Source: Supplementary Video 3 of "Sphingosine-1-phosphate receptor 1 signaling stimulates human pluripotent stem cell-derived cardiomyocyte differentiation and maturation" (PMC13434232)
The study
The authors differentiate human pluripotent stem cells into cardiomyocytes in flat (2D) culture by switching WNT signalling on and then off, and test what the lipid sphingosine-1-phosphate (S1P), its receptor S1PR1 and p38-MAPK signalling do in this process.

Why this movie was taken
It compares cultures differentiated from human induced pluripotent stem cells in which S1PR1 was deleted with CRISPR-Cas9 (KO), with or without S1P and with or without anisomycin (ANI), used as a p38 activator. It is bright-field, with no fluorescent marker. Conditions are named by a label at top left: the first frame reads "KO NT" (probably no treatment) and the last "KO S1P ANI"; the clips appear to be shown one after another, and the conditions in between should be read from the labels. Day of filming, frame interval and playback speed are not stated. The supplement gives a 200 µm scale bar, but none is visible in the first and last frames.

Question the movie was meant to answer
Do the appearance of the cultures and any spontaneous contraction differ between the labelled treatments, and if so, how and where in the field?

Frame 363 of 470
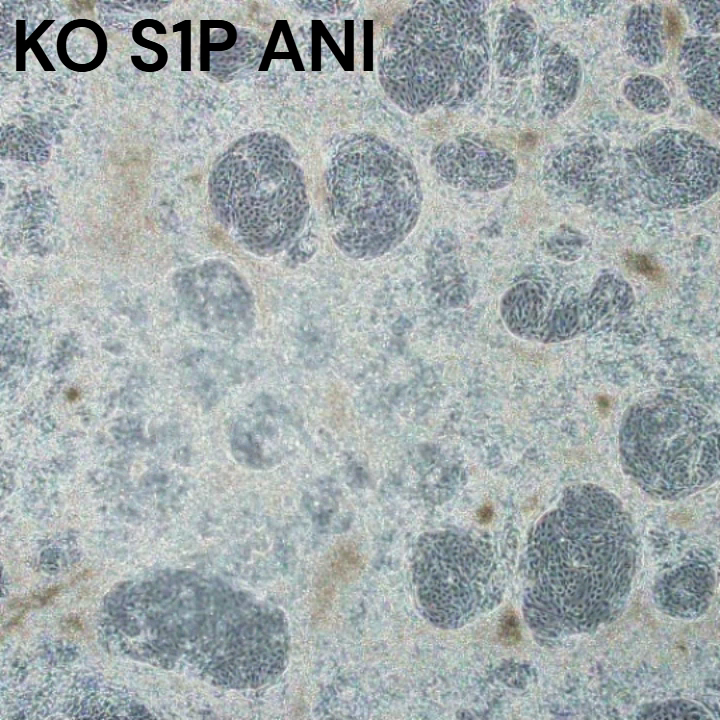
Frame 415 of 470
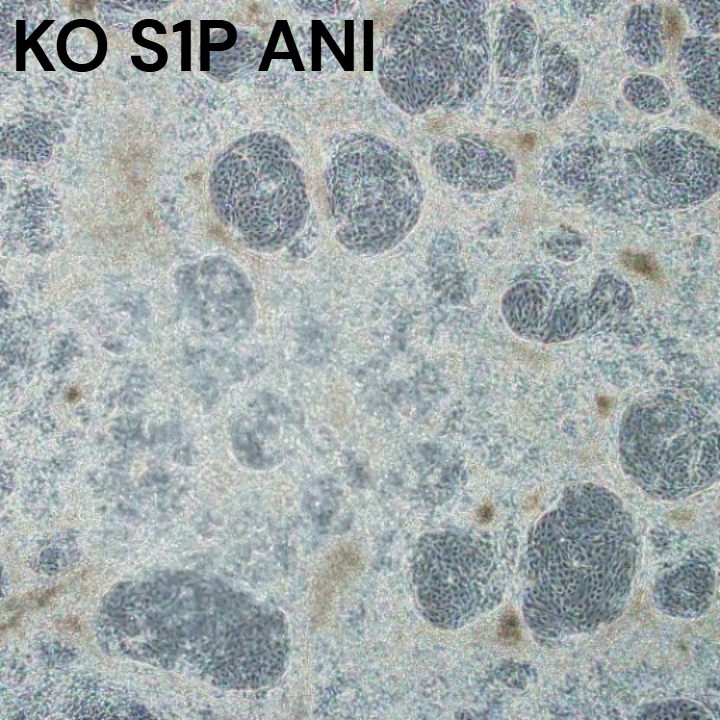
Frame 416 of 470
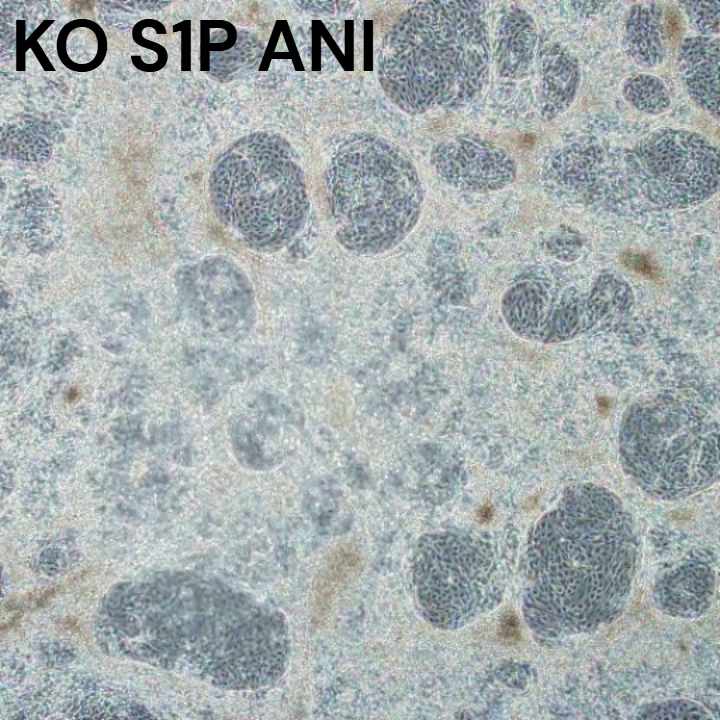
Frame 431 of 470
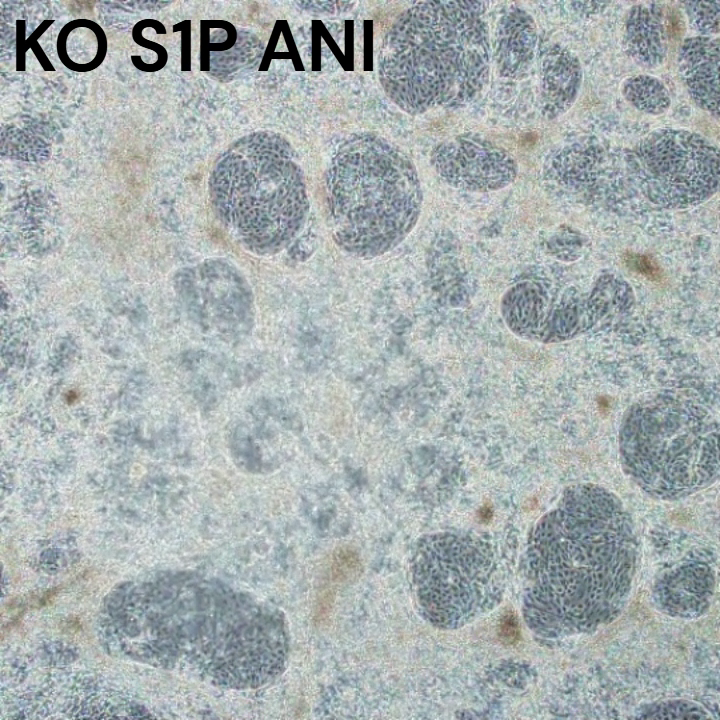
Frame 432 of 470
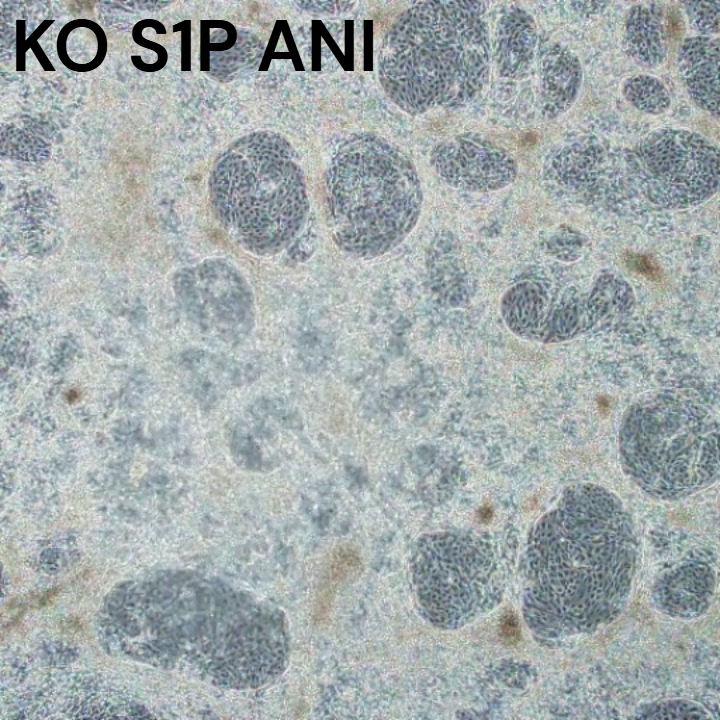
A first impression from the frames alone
Contraction crosses the network as a slow, directional wave that occupies more than half of each beat. Seen: shortening peaks in the far network near frames 384, 422 and 460. It reaches the tissue around the paired islands about 22 frames later (near 406 and 444), so the delay is more than half of the roughly 38-frame cycle. The order of regions was the same each time it could be followed. Established: well-coupled cardiomyocyte sheets usually conduct in a small fraction of a beat and look nearly synchronous. Inference: cardiomyocytes here may be sparse, weakly coupled or forced along winding paths around non-excitable islands. Alternatively, mechanical delay, or a circulating (re-entrant) wave entering from outside the field, may set the order. Playback may also be altered, although that would not change the ratio of delay to cycle. The background mentions contraction but not propagation.

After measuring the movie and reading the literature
Beats sweep slowly across the heart-cell sheet
In one filmed field of lab-grown human heart cells, each of two complete contractions took roughly half or more of the beat to cross less than half a millimetre; one sister clip shows a similar sweep and another shows a contraction that circles one spot.

Two limits come first. Motion is not voltage, and neither voltage nor calcium was imaged, so the electrical cause is inference. The evidence in this clip is one field with two complete beats.

In the knockout culture given S1P and anisomycin, the sheet does not twitch as a whole. Each beat starts at the lower edge and sweeps upward as a band of shortening, with tissue ahead of it stretched. Measured as local strain, the band peaks at frames 385, 423 and 462 near the bottom and at 410 and 448 just below the paired islands: 25 frames of a 38-frame cycle. In actively shortening tissue the spread is 21-22 frames, and the timing maps of the two beats correlate at 0.91. A second method gives about 20 frames. Still clips are more than ten times quieter. The observation is confirmed, with a caveat: tissue round the pair moves in a passive-looking way, and the leg below it takes 18 frames (47%). 'About half or more' is safer than 'more than half'.

The wave is slow whatever the playback rate. By the scale bar on the same field in Fig. 4e it advances roughly 0.55-0.7 mm per beat, so 35 mm/s would require a beat every 16-20 ms. At an assumed 30 frames per second the speed is near 0.5 mm/s.

The cause is open. The front is broad and crosses tissue with few islands, so a winding path is not the main reason. One wild-type field given serum shows a like wave, so knockout and anisomycin are not required. Of 8 beating-sheet clips in three movies, 3 show a clean travelling band and 5 do not by eye.

One of the three rotates. In the Video 1 S1P clip, shortening circles (315,150) for more than two turns, with one phase turn at radii of 90-150 pixels, and at 90-120 by the second method. Winding is unreliable at 200 pixels, the core shifts between cycles, and no shuffled null was run. In the target clip a pivot lies near (505,450), but winding fails at 190 pixels, one arc is almost silent, and the wave seems to enter from the lower left. A rotor there is possible, not shown.

The passages read do not report this. The paper calls S1P-activated replated cells synchronous, with delays near 10 ms, and maps no electrodes for this condition. Motion-mapped spirals in mixed human heart sheets are known after channel block. What is left as new is the slowness and the absence of such a drug. Calcium or voltage imaging at a known frame rate would decide it.

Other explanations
1. Mechanical delay or passive pull sets much of the order (about 15%). For: the region round the pair and at right has passive-type waveforms, so the last leg may be recoil; motion order need not equal excitation order (PMC7511828). Against: in the active tissue alone the span is still 21-22 frames, and stretch appears far ahead of the band at once.
2. Winding path round non-excitable islands (about 10% as main cause). For: islands move little. Against: the front is broad and crosses island-poor tissue; the island-poor FBS field behaves alike.
3. Independent pacemakers with chance lags (about 4%). Against: smooth gradient, fixed order, one period; but only two complete beats were counted.
4. Compression, duplicated frames or camera effect (about 1%). For: the FBS and KO S1P ANI bands run in nearly the same direction (73-81 degrees), and a few frames are noisy. Against: still clips are flat in the same pipeline, KO ANI beats nearly in step, and the S1P band rotates.
Sub-cases of the best explanation. Closed re-entrant loop inside this field (about 15%): for, phase runs on to 31-36 frames at upper right, with a phase singularity near (505,450) and winding -1 at 90-120 px by both methods; against, phase steps of 8-16 frames, near-zero amplitude on the south-east arc, winding 0 at 190 px, (520,680) is out of sequence at 17 frames, and the wave seems to enter from the lower left. Loop partly outside the field (about 20%): not excluded, not tested.

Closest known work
Nearest: PMC5715012 (opened). Brightfield motion mapping of hiPSC cardiac sheets with 50% cardiomyocytes shows unidirectional contraction waves (43 mm/s) and, after E-4031, anchored or meandering spirals. Same: motion-derived wave and spiral in mixed human culture. Left as new: a drug-free, as-differentiated 2D culture, and a speed about 80 times lower if playback is 30 fps.
PMC7511828 (opened): hiPSC-CM sheets; excitation is unidirectional but contraction order need not follow it.
PMC5339708 (opened): hESC-CM conduction 35 mm/s at day 18, up to 120 mm/s at day 28.
PMC6004038 (opened): HL1-6 cells, about 41 mm/s, spontaneous re-entry around conduction block.
PMC4452796 (opened): spontaneous re-entry, 255 ms, neonatal rat monolayers on glass.
PMC9299844 (opened): multiphasic contraction and passive stretch on rigid substrates.
PMC7070090 (not opened; abstract in search): spontaneous re-entrant waves in hiPSC-CM rings.
PMC4585316 (not opened; abstract in search): slow conduction in mixed strands.

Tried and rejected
- Displacement lag alone: rejected for the active tissue, because strain and strain rate travel too; not excluded for the last leg round the pair.
- Specific to KO, S1P or anisomycin: not supported, because 1 WT FBS field shows a like wave.
- Complete rotor in the target clip: not established.
- Single plane-wave speed: poor fit in the target (28-29 px/frame, R2 0.50-0.57) and meaningless in Video 1 S1P (R2 0.05-0.34); band timing and local phase gradients were used.
- Automatic clip cutting failed on Video 2; clips were cut at label changes.
Not run: a shuffled-data null for the phase winding, and the active-pixel test on SEW2871 and the Video 2 clips.

